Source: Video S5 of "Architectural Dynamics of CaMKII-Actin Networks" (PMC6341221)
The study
The authors mix purified proteins in flow chambers to study how the kinase CaMKII cross-links actin filaments, and how such networks respond to calcium-calmodulin, crowding agents and myosin motors. There are no cells.

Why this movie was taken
It tests how actin networks with and without CaMKII behave under force from myosin-II miniature filaments powered by ATP (2 mM). Red is rhodamine-phalloidin-labelled F-actin, tethered to the coverslip through biotinylated filaments; myosin, CaMKII and calmodulin are not labelled. Epifluorescence microscopy. Left panel: no CaMKII, labelled 3 min after myosin + ATP. Right panel: with C. elegans CaMKII (isoform d), labelled at first 30 min after myosin + ATP, then with calcium-calmodulin (1 µM calmodulin) added; exactly when it was added on the printed clock is not stated. Each panel has its own clock in seconds: left 0 to 620, right 0 to 745, so the two may not run in step. Scale bars 10 µm.

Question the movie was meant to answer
How is F-actin arranged over time in the presence of active myosin, without CaMKII and with CaMKII plus calcium-calmodulin?

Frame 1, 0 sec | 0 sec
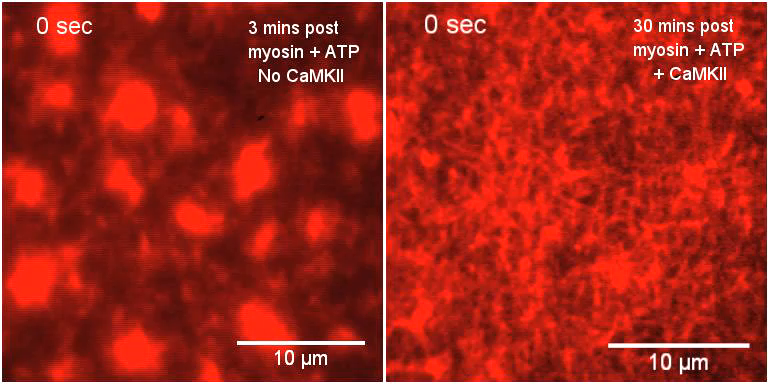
This is a minimal contractile system: F-actin tethered to the coverslip through biotinylated filaments, bipolar myosin-II miniature filaments that pull on it using ATP, and, in one chamber, CaMKII. From other work, CaMKII is a multi-subunit holoenzyme, typically of twelve subunits, so one particle can grip several filaments and cross-link them. Calcium-calmodulin binds its regulatory segment and weakens its hold on actin. The experiment asks whether these cross-links let a network withstand motor force, and whether calcium-calmodulin removes that resistance.

Without CaMKII, the actin is already clustered only 3 min after myosin and ATP. Phalloidin-labelled filaments are concentrated in dense foci roughly 2–4 µm across, with sparse, dim actin between them. Myosin probably slid and buckled weakly connected filaments into these clumps, although that collapse preceded the recording.

With CaMKII, the actin still spans the field after 30 min as a continuous mesh of short, interwoven bundles around small pores. A few denser patches suggest uneven packing or limited local contraction. CaMKII cross-links probably spread and resist the motor load, but depleted ATP or inactive myosin could also leave a network intact. Contraction after calcium-calmodulin arrives would show that the motors could still pull.

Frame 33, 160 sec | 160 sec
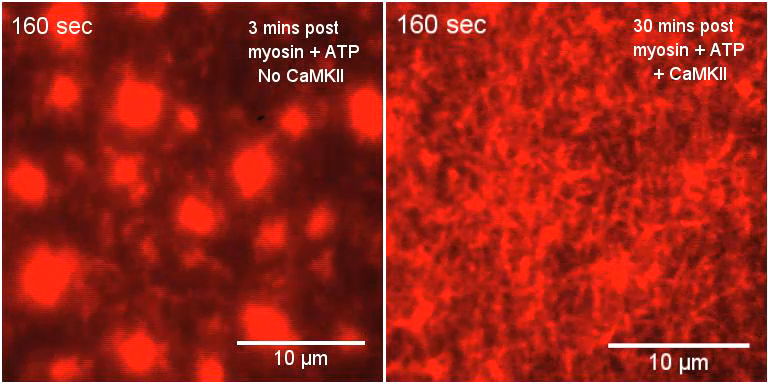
Without CaMKII, myosin is probably still tightening the clumps it made earlier. Elongated, ragged actin foci become rounder and more compact, and a diffuse patch condenses into a distinct focus after about 80 s. A small satellite beside the largest clump changes shape for over a minute, then merges with it between about 115 and 135 s. As it does so, the largest clump itself shifts almost 1 µm toward the satellite's side by 160 s, as if the two had been pulled together. Inward sliding of filaments would explain this, although sticky or entangled actin could also help a clump round up. Most other large foci move less than half a micrometre and stay apart, probably because biotin tethers hold them and too few filaments connect neighbours to transmit tension. The actin between them dims slightly, through either recruitment or bleaching.

With CaMKII, the mesh keeps its pores, bundles and denser patches in nearly the same places, with no coordinated contraction. That fits cross-links bearing the load, but motor activity in one chamber at about 3–6 min does not prove it in the other at 30 min.

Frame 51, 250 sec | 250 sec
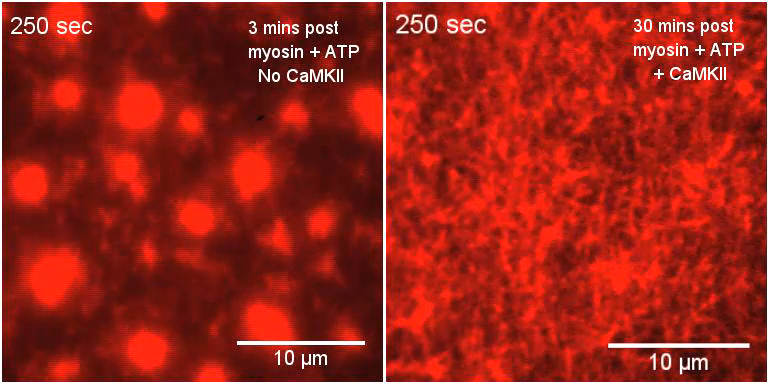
Without CaMKII, contraction has probably slowed toward a plateau, with most of the mobile actin already gathered into clumps. The large foci persist as separate bodies, and no neighbouring pair fuses. Remaining rearrangement is local: one angular focus becomes rounder, a small satellite draws up against its neighbour as a short tail without fully merging, and one large clump near the lower edge shifts by about 0.7 µm, mostly at 175–205 s, then stops. The largest clump ends its own shift at about the same time, after moving another half micrometre in the same direction. Other foci stay put, so these steps are local. A tether or connecting filament could have given way under myosin tension, though rearrangement inside each clump could do the same. Smaller foci keep changing outline, and one goes from rounded to triangular, so they seem looser than the large ones. Motor pulling or thermal motion of loosely held filaments could explain that.

With CaMKII, the same bundles, pores and dense patches persist, with no directed flow. The panel label does not yet mention calcium-calmodulin, so this extends the baseline without testing whether CaMKII is what holds the network open.

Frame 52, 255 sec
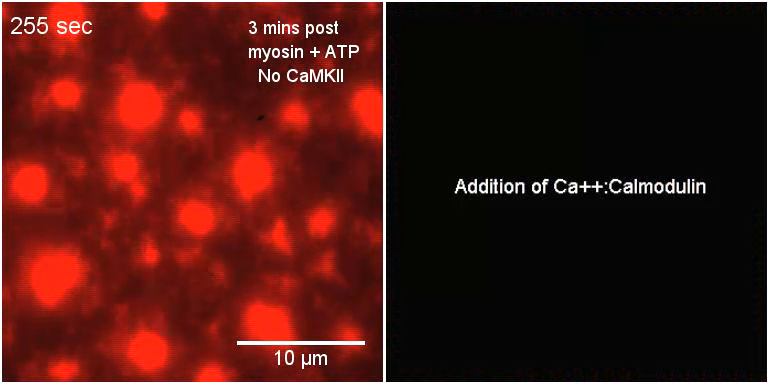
The CaMKII chamber now receives calcium-calmodulin, the test the baseline was leading up to. A caption replaces the network, so no response is visible yet, and the missing actin signal does not mean the mesh has dissolved. From other work, calcium-calmodulin binding to the regulatory segment frees the kinase domain and competes with actin binding. With ATP present, activated subunits can also autophosphorylate, which in some isoforms further favours release from actin. If CaMKII cross-links are what hold the mesh open, their loss should let myosin gather the filaments into foci like those in the other chamber. A mesh that stays intact would suggest exhausted motors or cross-links that calmodulin cannot release. The exchange of solution could itself disturb filaments or, if the buffer carries ATP, refuel myosin.

Without CaMKII, the actin foci keep their places and sizes over these 5 s, consistent with the slow plateau.

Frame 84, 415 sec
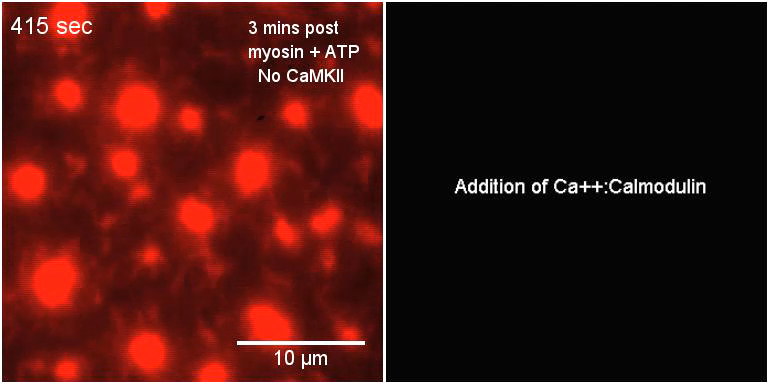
Without CaMKII, the actin stays close to its contracted plateau: the large foci keep their places and sizes for 160 s, and no neighbours fuse. Tethers to the coverslip and too few filaments linking one clump to the next would explain why contraction stays local.

The smaller foci still rearrange. The satellite that had drawn up as a tail does not merge: it stands clear of its partner at about 285 s, touches it again between about 305 and 350 s, and ends dimmer and separate at 415 s while its partner becomes rounder. Their contact is therefore repeatedly made and lost, perhaps because weak links let go and rebind, or because a loosely held satellite swings against its neighbour. Nearby, a rounded focus stretches from about 310 s, and the triangular one beside it becomes a tilted oval by 415 s. Uneven myosin pulling could reshape both, but thermal motion of loosely held filaments, including movement out of focus, remains possible.

The CaMKII network is still replaced by the caption, so its response to calcium-calmodulin remains unknown, and the caption's length does not measure incubation time.

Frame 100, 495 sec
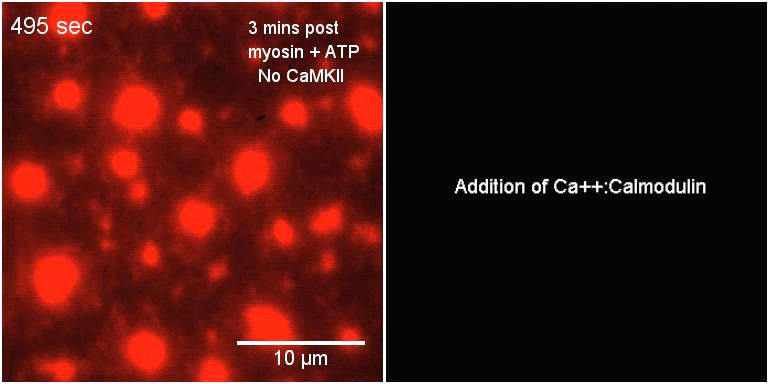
Without CaMKII, the large-scale contraction remains stalled, but sparse actin between the clumps is still being reorganised. A faint trail below the central clump resolves by about 430-440 s into a thin strand leading to a small spot. The strand is gone by 455 s, leaving a discrete spot about 3 µm from a smoother, rounder clump. Myosin may have reeled the strand into one or both ends, or the link may have broken; drift out of focus could also hide it. Neither the clump nor the spot moves much toward the other, so any tension the strand carried was too weak to overcome their anchorage. This supports the idea that few, short-lived connections keep contraction local.

The satellite that separated earlier stays apart and looks more compact, so it has not simply dispersed. The large foci hold their places without fusing.

The caption still hides the CaMKII network, so the calcium-calmodulin test remains open.

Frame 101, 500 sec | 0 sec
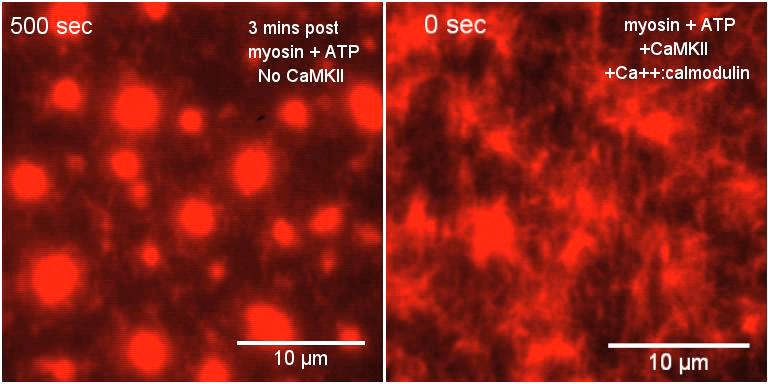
With calcium-calmodulin now present, the CaMKII chamber still holds a field-spanning actin network, so the mesh had not fully collapsed when this recording began. It is already coarser than before: ragged patches, the largest about 3-4 µm across, sit among frayed strands and darker gaps, and the texture is roughly one and a half times as wide as in the fine baseline mesh at the same magnification. Unlike the compact, isolated clumps without CaMKII, these patches still merge into surrounding filaments. That could be an early stage of contraction, with calmodulin loosening some CaMKII cross-links so that myosin can gather filaments locally while the remaining links keep the network connected. None of the baseline arrangement can be recognised, so either the network rearranged during the caption or this is a different field that was already uneven. Solution exchange could have disturbed the mesh too. The restarted clock does not say how long calmodulin has been acting, so this is a new starting point; the test is whether the patches now draw in their surroundings.

Without CaMKII, the actin clumps show no clear change over these 5 s.

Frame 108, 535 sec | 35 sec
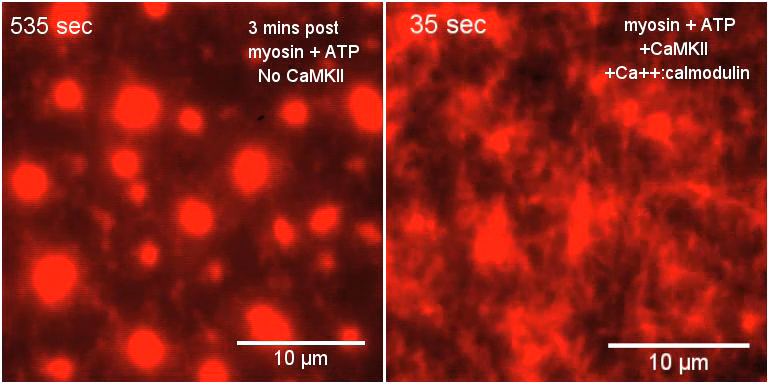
With calcium-calmodulin present, the CaMKII network has become mobile. Its strands rearrange every few seconds, whereas the baseline mesh kept its bundles and pores for minutes. Calmodulin has probably released some of the CaMKII cross-links, so filaments can slide or swing between the attachments that remain.

Two neighbouring central patches join within about 10 s, then narrow into an upright spindle by 35 s. The largest patch changes from a ragged block to a narrower wedge without leaving its place. To the right, a bundle becomes distinct by about 30 s and arches over a dark pore by 35 s. Myosin pulling could draw filaments together in this way, but thermal swinging of loosened strands or residual flow could contribute. The patches do not drift together, so bulk flow alone is unlikely. The network still spans the field and no isolated round foci have formed, so this is remodelling rather than collapse.

Without CaMKII, the clumps remain at their plateau.

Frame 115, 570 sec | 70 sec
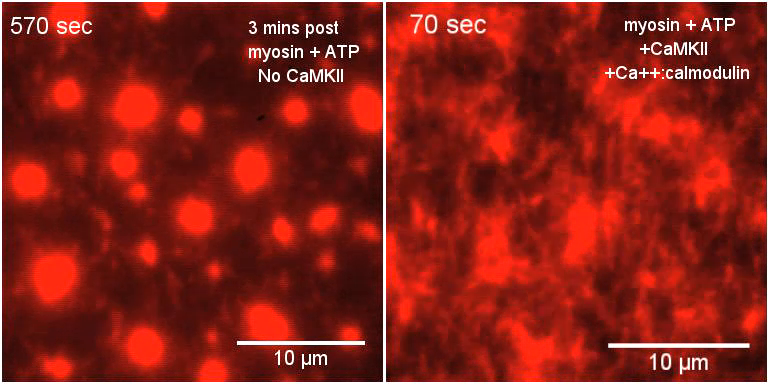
With calcium-calmodulin present, the CaMKII network keeps loosening and regathering locally, with no net collapse yet. Filaments leave some patches while others collect them, as expected if weakened cross-links let myosin pull in competing directions.

The largest patch, a wedge at 35 s, narrows into an upright block by about 45-50 s, then becomes dimmer and frayed by 65-70 s, so its earlier narrowing was not steady compaction. The neighbouring spindle stays dense and broadens, and a smaller patch beside it draws close enough to touch by about 65 s. To the right, the arched bundle breaks up after about 45 s, and actin gathers above its former path into a ragged patch roughly 2-3 µm across by 70 s. Myosin could have reeled the bundle in, though loose strands swinging out of focus could also blur one patch and sharpen another. Fine upright strands run between patches, but the mesh had the same bias before calmodulin, so they are not a sign of new tension.

Without CaMKII, the clumps remain at their plateau.

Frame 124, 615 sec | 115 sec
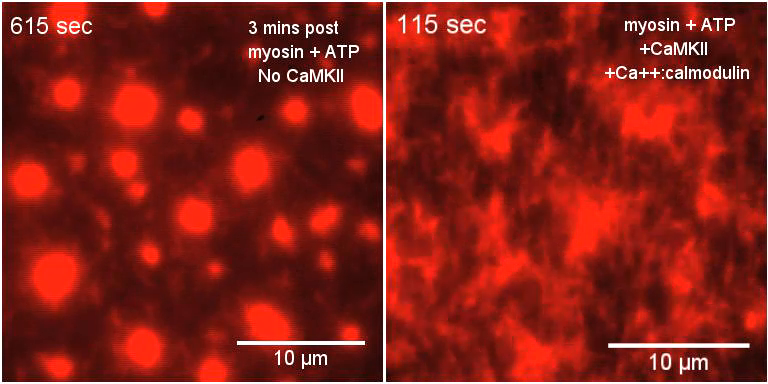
With calcium-calmodulin present, the CaMKII network is now gathering actin into a few denser patches while others come apart, so contraction is probably starting to favour particular sites. The central spindle and its smaller neighbour are bridged by about 80 s and share one body by 90-100 s, a leaning wedge roughly 5-6 µm long. Over the same period, the loose, elongated cluster above and to its right draws into a notched block 3-4 µm wide, which keeps its place through 115 s. The once-largest patch continues to fray into separate strands, and the patch that replaced the arched bundle thins, then re-forms smaller and lower.

Partly released CaMKII cross-links would let myosin draw in nearby filaments, while the remaining links and tethers hold the rest. Sticking between loosened bundles could also join patches. Gains at some sites are matched by losses at others, with no clear rise in dense actin overall. The wedge and block still grade into surrounding mesh, and the network remains connected across the field, so contraction is partial.

Without CaMKII, the large clumps remain at their plateau.

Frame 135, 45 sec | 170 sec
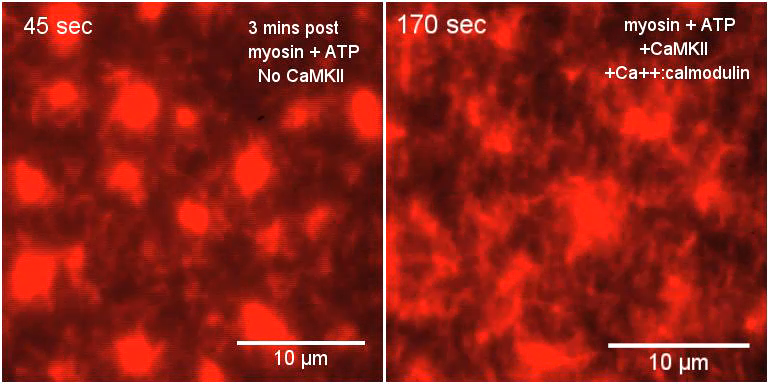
With calcium-calmodulin present, the CaMKII network keeps feeding actin into a few anchored sites without tearing apart between them. The central wedge broadens by about 125-135 s into a ragged body, roughly 4 µm wide by 170 s, with its edges reshaping but its position fixed. The notched block above and to its right also stays put and partly loses its notch, while the patch to the upper left of centre thins to a small remnant.

Myosin is probably drawing loosened filaments toward better-connected sites as weaker ones lose them, though sticking between bundles could also stabilise a patch. Curved strands come and go on the left side of the mesh, so links there still appear to be exchanging or swinging. Actin still connects the patches, so CaMKII release looks incomplete or other attachments hold the mesh.

Without CaMKII, the recording has restarted at 0 s: the return of ragged foci and brighter intervening actin is a replay of early contraction, not relaxation of the clumps.

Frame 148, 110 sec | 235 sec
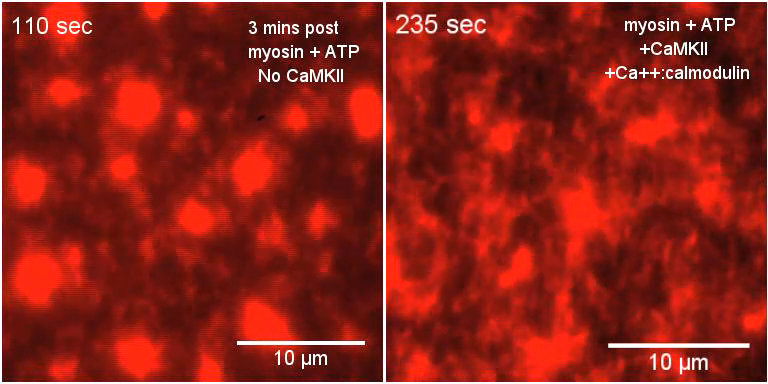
With calcium-calmodulin present, the CaMKII network's dense sites are shrinking as well as tightening. The ragged central body, 4-5 µm wide at 170 s, loses its frayed margins and narrows to a dense core about 3 µm wide by 200-235 s. Below it, a loose diagonal streak separates by about 180 s. Its lower part disperses, while its upper part becomes a teardrop about 2-3 µm long that then holds its shape and place. The notched block flattens into a smaller bar.

Myosin may be pulling in filaments that CaMKII no longer holds firmly, while tethers fix each site. Yet the core's dense area falls by about a third, the bar shrinks too, and dense actin across the field does not increase. Frayed edges may therefore have detached or swung out of focus; the densest actin is at the top of the display range, so closer packing cannot be confirmed from brightness. By 235 s an upright bundle rises from the lower patch toward the central core, and curved strands on the left outline a pore for about 20 s, so the mesh still connects its denser sites.

Without CaMKII, the replay again shows ragged foci rounding up.

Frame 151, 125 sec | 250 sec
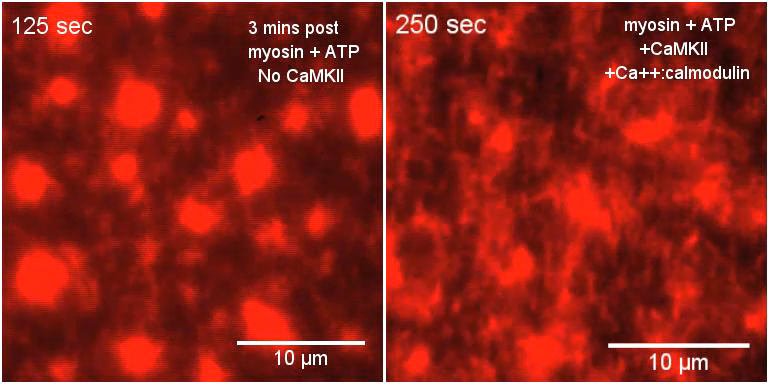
With calcium-calmodulin present, the CaMKII network holds its dense sites in place while actin around them keeps reshaping, so there is little net contraction over these 15 s. The central core tilts into a slanted body without clearly shrinking. The patch below it narrows from about 5 to 3-4 µm, mainly by losing its right-hand margin. The upright bundle between them thins and bends into a slanted, broken line, but neither end moves noticeably toward the other. Any tension along it is probably too weak or too brief to overcome the attachments at those sites.

The teardrop, which had seemed settled, becomes hooked as its lower end joins a strand on its left. Myosin could be drawing that strand in, or a loose filament bundle may simply have swung against it and stuck. A rounded pore on the left stays outlined, so the mesh remains connected.

Without CaMKII, the replay continues to show compact, separated clumps.

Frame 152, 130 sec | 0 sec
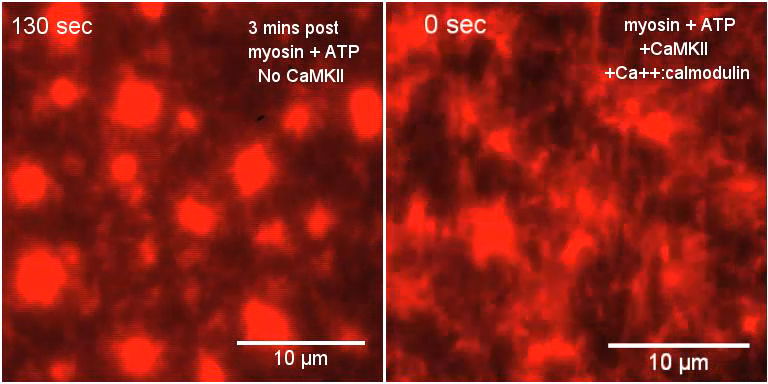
The CaMKII network has not suddenly reorganised: its clock reads 0 s and every patch and strand matches the first view after calcium-calmodulin, so this is a repeat of that opening image. The return of the large ragged patch left of centre is neither relaxation nor renewed contraction.

Placing the start beside the 250 s state shows the net effect over this recording. Actin left that patch, about 3-4 µm across, and a single dense core formed nearer the centre, where there had been two small, separate patches among loose strands. The loose cluster to the upper right drew into a bar close to its original place, and the patch at the lower edge persisted nearby. Myosin probably redistributed filaments that CaMKII no longer held firmly, while tethers and remaining cross-links kept some sites fixed. Thermal rearrangement could have contributed. Even at 250 s, strands joined the dense sites, so the network had remodelled without reaching the isolated, rounded clumps seen without CaMKII.

Without CaMKII, the replayed clumps show no clear change over these 5 s.

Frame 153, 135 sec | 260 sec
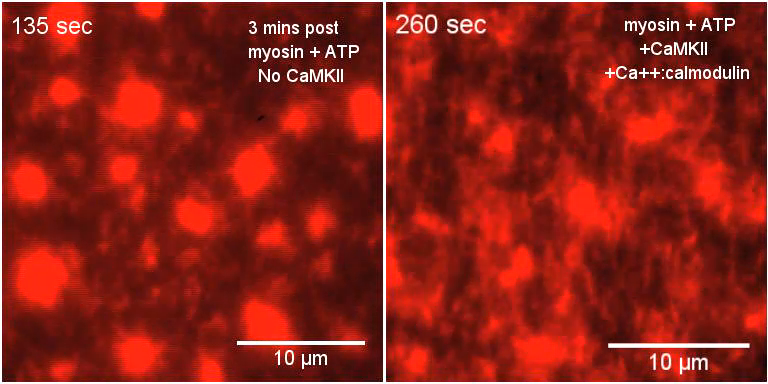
The CaMKII network is still in its late, partly contracted state. Its clock resumes at 260 s with the arrangement continuing from 250 s, so the 0 s view was an isolated repeat of the starting image.

About 10 s after the 250 s state, the dense central core remains a slanted body with a tapering lower end, and the hooked teardrop is now a compact two-lobed focus. The strand it joined has stayed attached over these 10 s, which fits capture by myosin pulling or by sticking, but is too short to show that the link is lasting. The bundle below the core remains broken into short segments, so little tension probably passes along that path. The bar to the upper right and the patch at the lower edge also persist, with a diffuse mesh between them. Calmodulin-weakened cross-links thus seem to permit local gathering, while tethers and residual links still prevent full collapse.

Without CaMKII, the replay shows the satellite merging into the largest clump again.

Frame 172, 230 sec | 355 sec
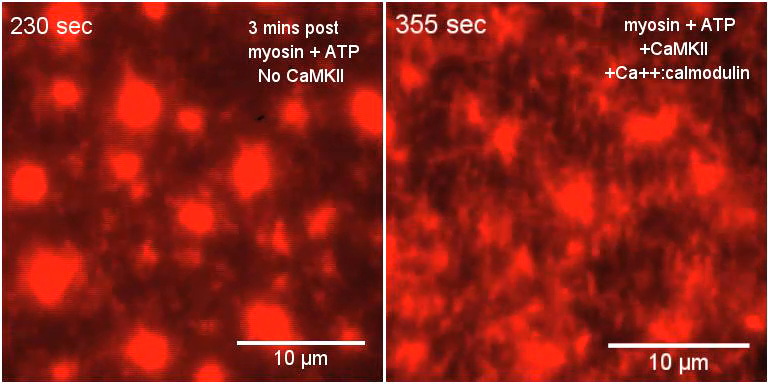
With calcium-calmodulin present, the CaMKII network retains actin at some anchored sites while losing it at others, so local gathering remains reversible. The central core persists, but by 340-355 s it has lost its tapering lower end and become a rounder body, shifted less than 1 µm toward its upper left. Myosin may have drawn the tail in, or weakly held filaments may have detached.

The two-lobed focus below and left becomes a triangle by 290-310 s, then thins to a small, dim peak by 355 s. Its links were probably weak or still exchanging, though some filaments could have swung out of focus. The pore to its left loses its clear outline as strands spread across it, while a darker gap stands out below and right of the core. The upper-right bar and lower-edge patch persist within a connected mesh, so collapse remains incomplete.

Without CaMKII, the replay continues with separate clumps.

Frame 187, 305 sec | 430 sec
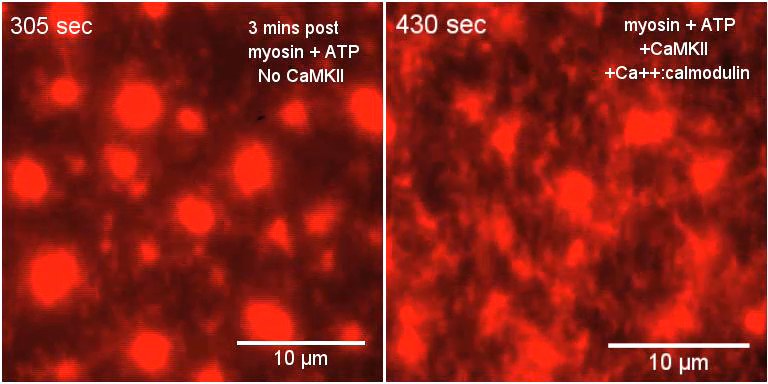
With calcium-calmodulin present, the CaMKII network is still condensing actin, most clearly at its established sites. The upper-right bar thickens and its notch fills by about 390-430 s, leaving a solid block roughly 3 µm wide. The patch below and right of it sharpens from a loose blob into a compact triangle by 390 s and keeps that form. The central core remains rounded and in place. Myosin is probably packing filaments inward where tethers and residual cross-links provide anchorage, although sticking between bundles could help preserve these shapes.

Newer gathering looks less secure. Diffuse actin beside the dark gap draws into an oblique band by about 390 s, then a focus roughly 2 µm wide beneath the triangle by 405-420 s. By 430 s that focus is frayed again, with a thin strand reaching up and left, so its links are probably weak or still exchanging. Mesh still joins the dense sites.

Without CaMKII, the replayed clumps remain separate near their plateau.

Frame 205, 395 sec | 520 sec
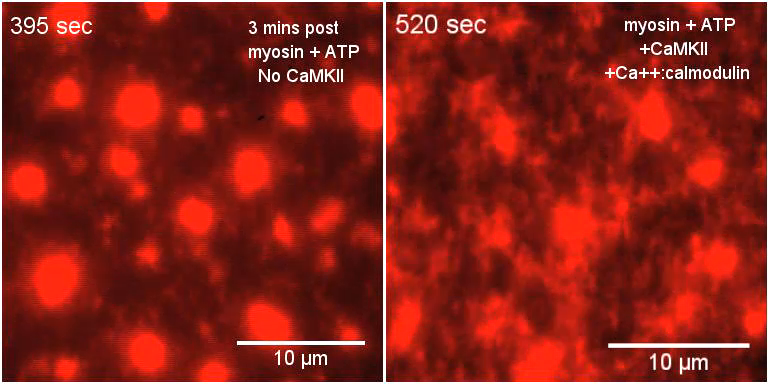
With calcium-calmodulin present, the CaMKII network now lets a dense focus travel. The central core stays at its site until about 445 s, links to a short bundle below by 460-475 s, then moves about 2 µm toward it by 520 s, while the triangle and other foci hold their places. Movement along one connection at roughly 0.03 µm/s fits myosin shortening that link while weakened CaMKII cross-links no longer hold the core to its other neighbours. Loss of an opposing attachment could also release it. The core becomes ragged by 505-520 s, so some attachments may be pulling filaments out of it. In other cross-linked actomyosin gels, arms of a few filaments join clusters and provide the basis for their fusion (PMC3388086).

The right side forms rounder foci. The upper-right block, over 3 µm wide at 430 s, rounds up by 460-475 s and narrows to an oval about 2.5 µm wide by 520 s. The frayed focus below the triangle spreads at 445 s, re-forms by 460 s and is compact by 490-505 s, so that site recaptures actin, and by 520 s it touches a small bundle on its left. Mesh still spans the field.

Without CaMKII, the replayed clumps remain at their plateau.

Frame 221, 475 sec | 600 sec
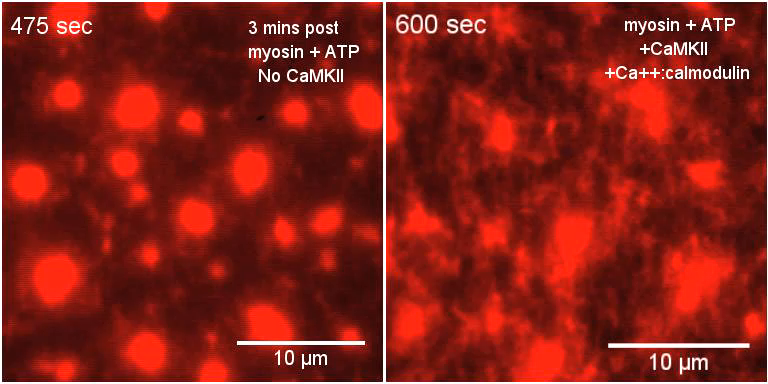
With calcium-calmodulin present, the CaMKII network is now gathering actin into discrete foci on its left side as well. There, a loose, ring-like patch near the lower edge closes up after about 560 s into a spot roughly 1 µm wide by 585-600 s. The elongated patch beside it rounds up, and faint actin above draws into a small triangle by 600 s. On the right, the focus below the triangular focus joins its neighbouring bundle by 545 s, and they remain one body about 4 µm across. Myosin probably pulls these weakly linked filaments together, though sticking could help hold the merged body.

The central core moves about half a micrometre further toward the actin below it by about 555 s, then stops and tightens into a downward-tapering wedge, so the link may have shortened as far as new attachments allow. The upper-right oval loosens into a frayed diagonal patch by 585-600 s, so its rounding did not last. Its attachments may have been pulled apart, or filaments may have left focus. Strands still connect many foci.

Without CaMKII, the replayed clumps remain at their plateau.

